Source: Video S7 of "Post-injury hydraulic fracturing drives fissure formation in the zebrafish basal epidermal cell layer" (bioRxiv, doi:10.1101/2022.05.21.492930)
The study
The authors tear the tailfin of living, anaesthetised zebrafish larvae, 3 days post-fertilization, with a glass needle, film the two-layered epidermis (superficial and basal layers) as it heals, and test what external osmolarity and myosin II contractility do in it.

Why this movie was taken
It is part of the work on endosomes in basal cells during wound healing. The larva is TgBAC(ΔNp63:Gal4); Tg(UAS:mCherry); Tg(UAS:2xFYVE-GFP), so basal epidermal cells express both markers. Left, green: GFP-2xFYVE, which binds the lipid PI3P on early endosome membranes and is cytosolic where there is no such membrane. Right, magenta: mCherry, which fills the cytoplasm and serves as a volume marker. The same field appears in both panels. The matching figure uses ordinary hypotonic E3 medium. Each frame is a maximum-intensity projection of spinning-disk confocal planes, one per minute; the printed clock runs from 0 to 79 min. The caption does not say how clock zero relates to wounding, or where the wound lies. Scale bar 20 µm.

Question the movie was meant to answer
Do the FYVE-labelled compartments in basal cells change in number, size or distribution over time in a wounded larva, and if so when and where?

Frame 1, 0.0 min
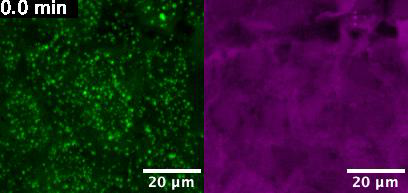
The basal epidermal cells form the lower layer of the larval tailfin skin, beneath superficial cells that carry no label here. Like most cells, they constantly internalise membrane and fluid. On early endosomes, the kinase Vps34 makes PI3P, which recruits FYVE-domain proteins that help direct cargo to recycling or degradation. The 2xFYVE probe therefore reports PI3P-bearing membrane, not endocytosis itself. Intact skin separates body fluid from the far more dilute E3 medium. In other work on larval fins, a tear breaches that barrier, and the osmotic change helps trigger basal cell migration. The experiment asks whether the endosomes are remodelled as well.

At clock zero, the basal cells hold many small, separate endosomes, seen as FYVE puncta about a micrometre across or less over a faint cytosolic haze. Some puncta ring dimmer patches, probably nuclei, so cell outlines can only be guessed. A few brighter, larger spots lie near the upper edge of the field; these could be bigger endosomes or clusters.

mCherry fills a nearly continuous sheet with no obvious large vacuoles excluding it. Dark gaps interrupt the sheet near the upper edge and could be torn tissue, folds or unlabelled cells. Because clock zero is not tied to wounding, this may not be an unwounded baseline.

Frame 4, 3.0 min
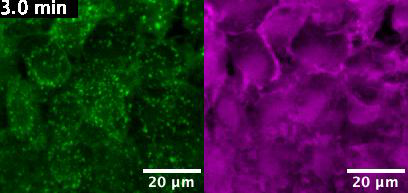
The basal cells abruptly lose their flat, continuous arrangement, and gaps appear between them. At 1 min the mCherry sheet darkens in patches near the upper edge. By 2 min separate cell bodies and gaps are visible well into the field, and by 3 min some cells have bright rims beside narrow dark clefts. Gaps this dynamic make my earlier "unlabelled cells" explanation unlikely.

The cells are probably being pulled or pushed apart, by contraction or by fluid entering between them. Tissue shifting in depth could exaggerate the effect. mCherry also brightens across much of the sheet, which could mean thicker cells or more concentrated cytoplasm, so it does not establish swelling or shrinkage.

The endosomes remain small. Many FYVE puncta look dimmer against a stronger cytosolic haze, perhaps because some probe has left PI3P membrane or because the cytoplasm is thicker. In one rounded cell, puncta ring a smooth mCherry-filled centre, probably the nuclear region. No large FYVE-coated compartments have appeared yet.

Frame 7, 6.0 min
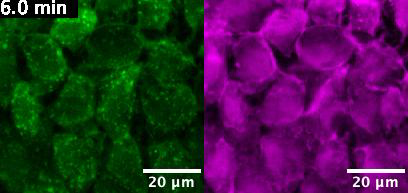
The basal cells round up and come apart across nearly the whole field. The gaps were clearest toward the upper edge at 3 min; by 5 min they outline cells in the middle of the field, and by 6 min cells near the lower edge too. Cells become oval, while one between them narrows to a bright, tapering wedge. Thin mCherry-filled strands still bridge some gaps, probably processes or retained attachments. In this movie alone, cortical tension, lost adhesion or fluid entering between cells could each explain this. Companion movies of other larvae narrow the choice: such gaps spread from the wound, fill with dextran from the medium, barely open in isotonic medium, spread less far with myosin II blocked, and leave E-cadherin at cell borders. Entry of dilute medium, helped by contraction, is the likeliest cause; wholesale junction loss is not.

The endosomes change over the same minutes. Distinct FYVE puncta fall from about 320 at clock zero to about 140, while cytosolic probe fills out whole cell bodies. Probe leaving PI3P membrane would explain both, although thicker cells would also hide small puncta in haze. Puncta persist in most cells, so PI3P is not wholly lost, and no enlarged FYVE-coated compartments are evident.

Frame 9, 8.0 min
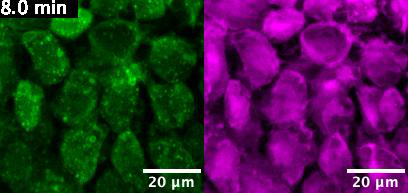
The basal cells now form their first clearly enlarged PI3P-bearing compartments. By 8 min, a cell in the lower part of the field holds a FYVE ring about 2 µm across with a dim centre, as expected when the probe coats the membrane of a fluid-filled vesicle. Rounder, larger FYVE spots also appear in two or three other cells, and a bright cluster that was building at the top of the central cell at 7 min now looks partly ring-like. Small puncta persist, so only a few endosomes have changed. Fusion of small endosomes, newly closed macropinosomes gaining PI3P, or osmotic swelling could each produce such rings.

Meanwhile the cells continue to round and separate. The large oval cell narrows, its mCherry rim thickening around a dimmer centre, and the wedge beside it gives way to compact bright lumps. Rounding cells have surplus surface membrane, and internalising it could feed these compartments, but that link is a guess.

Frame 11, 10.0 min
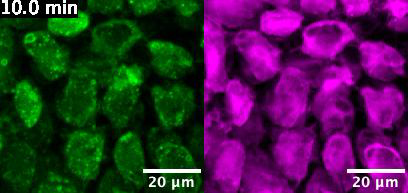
The basal cells are now forming enlarged PI3P-bearing compartments in several separate cells, so this is not one cell's oddity. In the upper-left cell, a faint, wider FYVE outline at 8–9 min tightens by 10 min into a bright ring about 2.4 µm across, and smaller rings sit in a cell at the left edge and in one at the lower right. A compartment that contracts while its coat brightens is more likely to be losing fluid than swelling, though the early outline is weak. The ring seen at 8 min in the lower cell is no longer distinct; it may have shrunk, lost PI3P or moved out of view. Most puncta remain small.

The cells also keep compacting: the rounded cell at upper right becomes smaller and angular, and gaps widen. Its mCherry brightens, as expected from thickening, though concentrated cytoplasm is possible. The large oval cell's dim centre lacks both markers and has no sharp FYVE coat. It could be a thin region, a cavity or a fluid-filled compartment that carries little PI3P.

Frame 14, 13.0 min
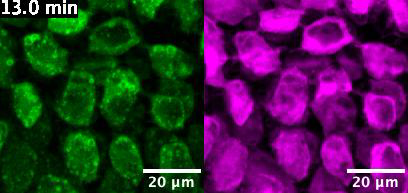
The basal cells have largely finished coming apart, and the main change is now within single cells. At the right, a nearly uniform cell gains a sharp internal edge at 11 min. By 13 min it resolves into a compact body with a bright mCherry rim and a smooth, dim lobe beside it. The lobe contains both cytosolic markers but few FYVE puncta, as expected of a bleb or thin sheet that excludes organelles. A deeper cell, exposed as the upper one contracts, would look similar in projection. The lower-right cell also compacts, its thin arc becoming a thick cap around a dim centre.

In the left central cell, an oval patch near the upper end darkens in both markers by 12–13 min without a FYVE coat. This patch and the oval cell's dim centre could be fluid-filled compartments that lack PI3P, or thin regions. Nuclei are less likely, because untagged mCherry usually enters them.

FYVE endosomes become coarser and gather near the margins of several cells, notably at the top of the upper-right and central cells. Fusion or clustering could explain this. The upper-left ring stays recognisable at 11–12 min and only merges with a neighbouring bright spot at 13 min, so it has probably persisted.

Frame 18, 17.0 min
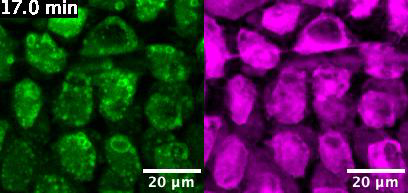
The basal cells are now coating vacuoles far larger than ordinary early endosomes with PI3P. In the rounded cell low in the field, just right of centre, an oval patch dim in both markers at 13 min gains a faint FYVE outline at 14–15 min and a sharp rim, about 6 by 4 µm, by 17 min. mCherry dims inside it, as expected of a fluid-filled compartment displacing cytoplasm. Its size invites confusion with a nucleus, but the continuous FYVE rim favours a vacuole.

This vacuole does not grow while its coat builds; its mean diameter falls from about 5.4 to 4.8 µm. The fluid was probably enclosed before PI3P arrived, as expected of a newly closed macropinosome, although a swollen endosome with a weak coat is not excluded. The dark patch in the left central cell still lacks a complete coat.

In the upper-left cell, a FYVE ring is clear again from 14 min and a matching mCherry hole deepens, so the same vacuole has probably lasted since 10 min. Smaller rings appear in the neighbouring cell and in cells at lower and upper right.

Cell separation has mostly plateaued, making continued rounding a less likely immediate driver. The upper-right cell becomes triangular, with thin strands reaching its neighbours, probably retained attachments under tension.

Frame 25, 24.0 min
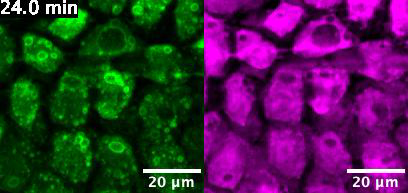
The basal cells now carry PI3P-coated vacuoles in most of the field, often several per cell. The upper-left cell goes from one clear ring to three or more by 22–24 min, and both central cells show rings near their upper ends that match mCherry holes, as expected if fluid-filled vacuoles displace cytoplasm.

Several vacuoles exist before they carry a visible coat. In the lower-left cell, an mCherry hole is an oblique slit by about 16 min and distinct by 19 min, before a faint FYVE ring appears around 22–24 min. The patch in the left central cell, dark since about 13 min, closes into a ring only by 24 min. That order suits macropinosomes acquiring PI3P after closure, though weak probe could hide an earlier coat.

The large oval vacuole tightens from a mean of about 4.8 to 3.7 µm while its rim brightens, so it is probably losing fluid and packing its PI3P into less membrane.

The triangular cell's dim centre, about 10 µm across, gains a faint FYVE outline. This may be another vacuole acquiring its coat, but perinuclear signal remains possible.

At the right, two compact cells lose their sharp outlines, and puncta scatter more widely; they are probably respreading, unless they shifted in depth.

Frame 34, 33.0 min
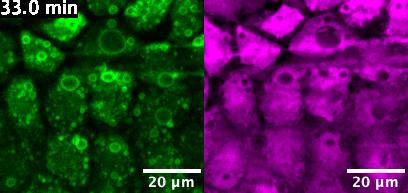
The basal cells keep coating vacuoles with PI3P while many begin to spread again. In the triangular cell, the faint FYVE outline sharpens by 25–28 min into a continuous ring matching the mCherry-poor centre. Untagged mCherry usually enters nuclei, so this looks more like a giant vacuole than perinuclear signal, though a nuclear marker would be needed to settle it. It shrinks from about 9.6 to 8.7 µm across by 33 min.

At the right, a single mCherry hole about 5.5 µm across is present by 27 min, gains an incomplete FYVE outline at 27–28 min and closes into a ring by 30 min, then measures about 4.8 µm by 33 min. Just below, a hole at 28 min gains a ring by 30–32 min. Fluid first, PI3P second, then shrinkage now recurs in separate cells, as expected of macropinosomes. In other work, macrophage macropinosomes shrink as Na+ and Cl− leave and water follows (PMC9203271). Vacuoles line the upper end of the central cell, while the oval one low in the field shrinks and rounds to about 2.5 µm.

Lower cells broaden and their gaps narrow, consistent with thinning during respreading. Cells near the upper edge stay compact, so vacuolation and recovery overlap.

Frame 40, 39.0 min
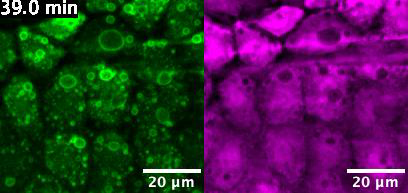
The basal cells are continuing to flatten and close ranks, while most of their large vacuoles persist but shrink. In the middle and lower rows the gaps narrow to thin seams, as expected if respreading cells broaden. The compact cells near the upper edge, which lagged before, now narrow the gaps to their left-hand neighbours, though dark clefts remain.

Vacuoles are still appearing. In the right central cell, an mCherry-poor hole about 5 µm across emerges in mid-cell around 35–38 min, with only a faint FYVE outline by 39 min. Late PI3P acquisition could explain this, though a weakly labelled swelling endosome could look similar.

Others contract. The giant vacuole narrows from about 8.7 to 7.3 µm, which is roughly 40% of its volume if it stays round, and its coat holds. A ring at the right, near 5 µm, becomes a 4 µm disc with its centre filled in and its mCherry hole lost, more like shrinking or flattening than PI3P loss, because its rim keeps its strength. The small vacuole low in the field flattens and its FYVE rim weakens, so that one may be losing PI3P. Respreading therefore proceeds while vacuoles are shrinking but not cleared.

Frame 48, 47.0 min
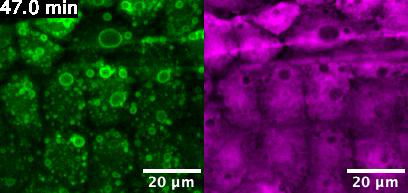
The basal cells are now passing vacuoles through different PI3P stages side by side. In the right central cell, the mCherry hole seen at 36–38 min has gained a distinct FYVE ring by 42 min, which brightens through 47 min while the vacuole shrinks from about 4.9 to 4.1 µm. Coating after the hole appears supports late PI3P acquisition, as expected of a macropinosome, and shrinkage during coating argues against a swelling endosome. Where its fluid came from remains untested.

The small flattened vacuole low in the field does the reverse: its FYVE rim fades until none is distinct by 47 min, yet its mCherry hole persists at nearly the same size. That favours PI3P loss during maturation over collapse, so FYVE counts alone would underestimate fluid-filled vacuoles.

The giant vacuole contracts further, to about 6.4 µm, with a stronger rim, and the large ring at the right does likewise.

Recovery also reaches the compact cells at upper left. The cleft between them fills from about 42 min and is largely gone by 44–47 min, probably as their margins spread and meet or overlap. The brightest cell beside them stays compact.

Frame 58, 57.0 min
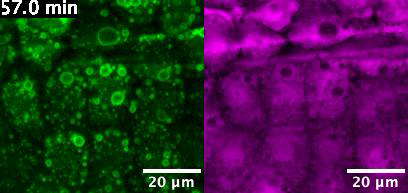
The basal cells are no longer visibly adding large vacuoles; the existing ones persist and change slowly. In the right central cell, the vacuole rounds up and shrinks from about 4.1 to 3.4 µm while its FYVE rim brightens and its mCherry hole sharpens. Retained PI3P on less membrane would fit fluid and membrane leaving together. The giant vacuole, by contrast, has nearly stopped shrinking, at about 6 µm, and largely keeps its coat. A vacuole at the right also holds near 3.4 µm, but its rim dims from about 54 min, so neighbouring compartments mature out of step.

Recovery now reaches the brightest compact cell near the upper edge, which broadens and dims. That cell is probably respreading; the small mCherry hole inside it was already there, so it is not a new vacuole.

In the flattened lower cells, broad mCherry-bright centres largely lack FYVE puncta, as expected of nuclei filled with untagged mCherry. This strengthens the case that the mCherry-poor giant compartment is a vacuole.

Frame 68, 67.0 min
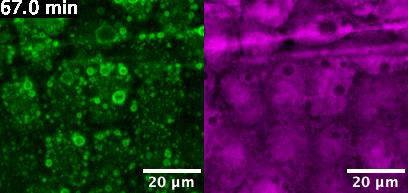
The basal cells are turning over PI3P on their vacuoles faster than they are removing the vacuoles themselves. In the left central cell, the FYVE ring fades into a dim disc between about 62 and 67 min, and a ring at the right is lost by 64–65 min. The matching mCherry holes persist in both, allowing for an offset of about 6 µm between the panels. A bright-rimmed neighbour, about 3.3 µm across, keeps its FYVE coat, so bleaching alone cannot explain the losses. The likelier cause is maturation: in other cells, PI3P on phagosomes partly drops as PIKfyve makes PI(3,5)P2 (PMC10309190), although no late-endosome marker tests that here.

The giant vacuole holds its size: the FYVE ring stays near 6 µm and the mCherry hole does not change. Its rim nevertheless loses about a quarter of its contrast and looks uneven. Losing coat without losing size points to PI3P loss rather than shrinkage.

Upper-edge cells keep broadening, and the clefts at upper left narrow further, leaving a small dark gap where cells meet. The lower rows barely change, so their respreading is probably near complete.

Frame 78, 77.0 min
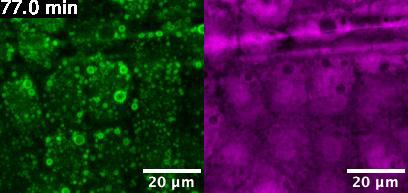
The basal cells are now stripping PI3P from more of their vacuoles, including the giant one, while the fluid-filled compartments themselves remain. The giant vacuole's FYVE ring, already fading, is still continuous at 70 min and breaks into a faint partial outline by 77 min, yet its mCherry hole stays dark and about 5 µm across. A vacuole at the upper end of the right central cell follows the same course, losing its ring between about 70 and 77 min, and the left central one loses its last faint coat.

Nearby vacuoles about 2–3 µm across keep bright FYVE rims, so each compartment seems to mature on its own schedule, probably as PI3P is consumed or converted.

Small puncta have meanwhile recovered. About 275 are distinct now, against about 140 at 6 min and 320 at clock zero. Small PI3P endosomes may be returning, perhaps partly from vacuole breakdown, although thinner cells also make puncta easier to see.

Cell outlines barely change, so respreading has nearly stopped. The basal cells have regained a largely continuous sheet without clearing their vacuoles.

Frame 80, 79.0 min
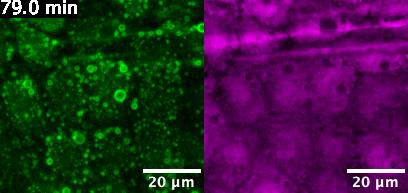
The basal cells end the movie as a nearly continuous sheet that still holds fluid-filled vacuoles, with no clear new event in these last two minutes. The giant vacuole remains an mCherry hole about 5 µm across with almost no FYVE coat, while the roughly 3 µm vacuole in the right central cell keeps its bright rim. That contrast supports separate maturation schedules, with PI3P loss preceding clearance.

Across the movie, the cells separate within minutes, form enlarged PI3P-bearing compartments from about 8 min, and respread before clearing them. Followed one by one, several large vacuoles take the same course: a fluid-filled hole appears, PI3P coats it over minutes, it shrinks by about a third or more in diameter, and several then lose the coat. That sequence fits macropinosomes better than swelling endosomes. Surplus membrane on rounded cells is a plausible source, and the fluid between cells a plausible filling. A tracer in the surrounding fluid would test uptake, and an unwounded control would test whether injury is the cause.

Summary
Basal epidermal cells form the lower layer of larval fin skin. They sort internalised cargo through early endosomes, whose PI3P recruits the FYVE probe. At 0 min, small FYVE puncta fill a nearly continuous mCherry sheet. Between 1 and 6 min, the cells round up and separate, while distinct puncta fall by more than half and cytosolic probe becomes more prominent. Companion movies of other larvae show that such gaps hold external fluid, barely open in isotonic medium, spread less far without myosin II activity and leave E-cadherin at borders. Dilute medium entering between contracting cells is the likeliest driver here too.

Enlarged PI3P-coated compartments appear from about 8 min and occupy most of the field by 24 min. The larger ones match mCherry holes, so they are probably fluid-filled vacuoles; one is about 10 µm across when its coat appears at 22–25 min. Several holes precede their coats, and the tracked vacuoles then shrink by about a third or more in diameter. This fits macropinocytosis of surplus membrane and fluid, but uptake was not shown.

The cells respread from roughly 24–33 min, mostly closing the gaps by 47–57 min. Several vacuoles, including the giant one, lose most of their PI3P by 77 min while persisting as mCherry holes. The sheet therefore recovers before its vacuoles are cleared.

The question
Yes: FYVE-labelled compartments change in size, number and distribution. Distinct small puncta fall from about 320 at 0 min to about 140 at 5–6 min, then climb slowly to about 275 by 70–77 min. Rings appear at 8–10 min, multiply by 24 min and remain common at 57 min. Individual vacuoles are largest when first coated and shrink afterwards: the giant one from about 10 to 6 µm, and others from about 5–6 to 2.5–3.5 µm. By 79 min some large rings have lost their coats, but small puncta and bright vacuoles remain. Enlargement occurs across most of the field, often at cell margins, notably the upper ends of the central cells.

The movie answers clearly for large compartments, but only partly for small ones, because changing cell thickness affects their visibility in projection. In companion movies gaps open within about 4–7 min of wounding and peak near 9–11 min, so clock zero here is probably soon after injury. Without the wound's position, or an unwounded control with this probe, the movie cannot show that injury causes the endosome changes.

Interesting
First, vacuoles lose FYVE on separate schedules: the giant one is nearly uncoated at 77–79 min, while a roughly 3 µm vacuole stays bright. This could mean individual maturation towards late endosomes. I am confident of the asynchrony, less so of its cause; Rab5 and Rab7 reporters, with PIKfyve inhibition, would test it.

Second, vacuoles appear as holes in the cytoplasm before PI3P coats them, and shrink once coated. The left central hole is dark from about 13 min and ringed by 24 min; the right central one follows at 36–42 min and falls from about 4.9 to 3.1 µm. They may be macropinosomes that acquire PI3P after closure and then lose fluid, as macrophage macropinosomes do (PMC9203271). Confidence is fairly high for the order and shrinkage, moderate for the origin, because weak coats could be missed. A fluid-phase dextran pulse and a membrane marker, imaged faster, would distinguish uptake from swelling of existing endosomes.

Third, puncta dim and drop in number as cells separate, before rings appear, and recover as cells flatten. PI3P may fall transiently, releasing probe, or thicker cytoplasm may mask puncta. In other larvae wounded in hypotonic medium, basal cells swelled by about 50% and then shrank over 15 min (PMC7721437), so volume could matter. Confidence in the cause is low. Punctate and cytosolic FYVE could be quantified in three dimensions against mCherry, with Vps34 inhibition and isosmotic medium as comparisons.

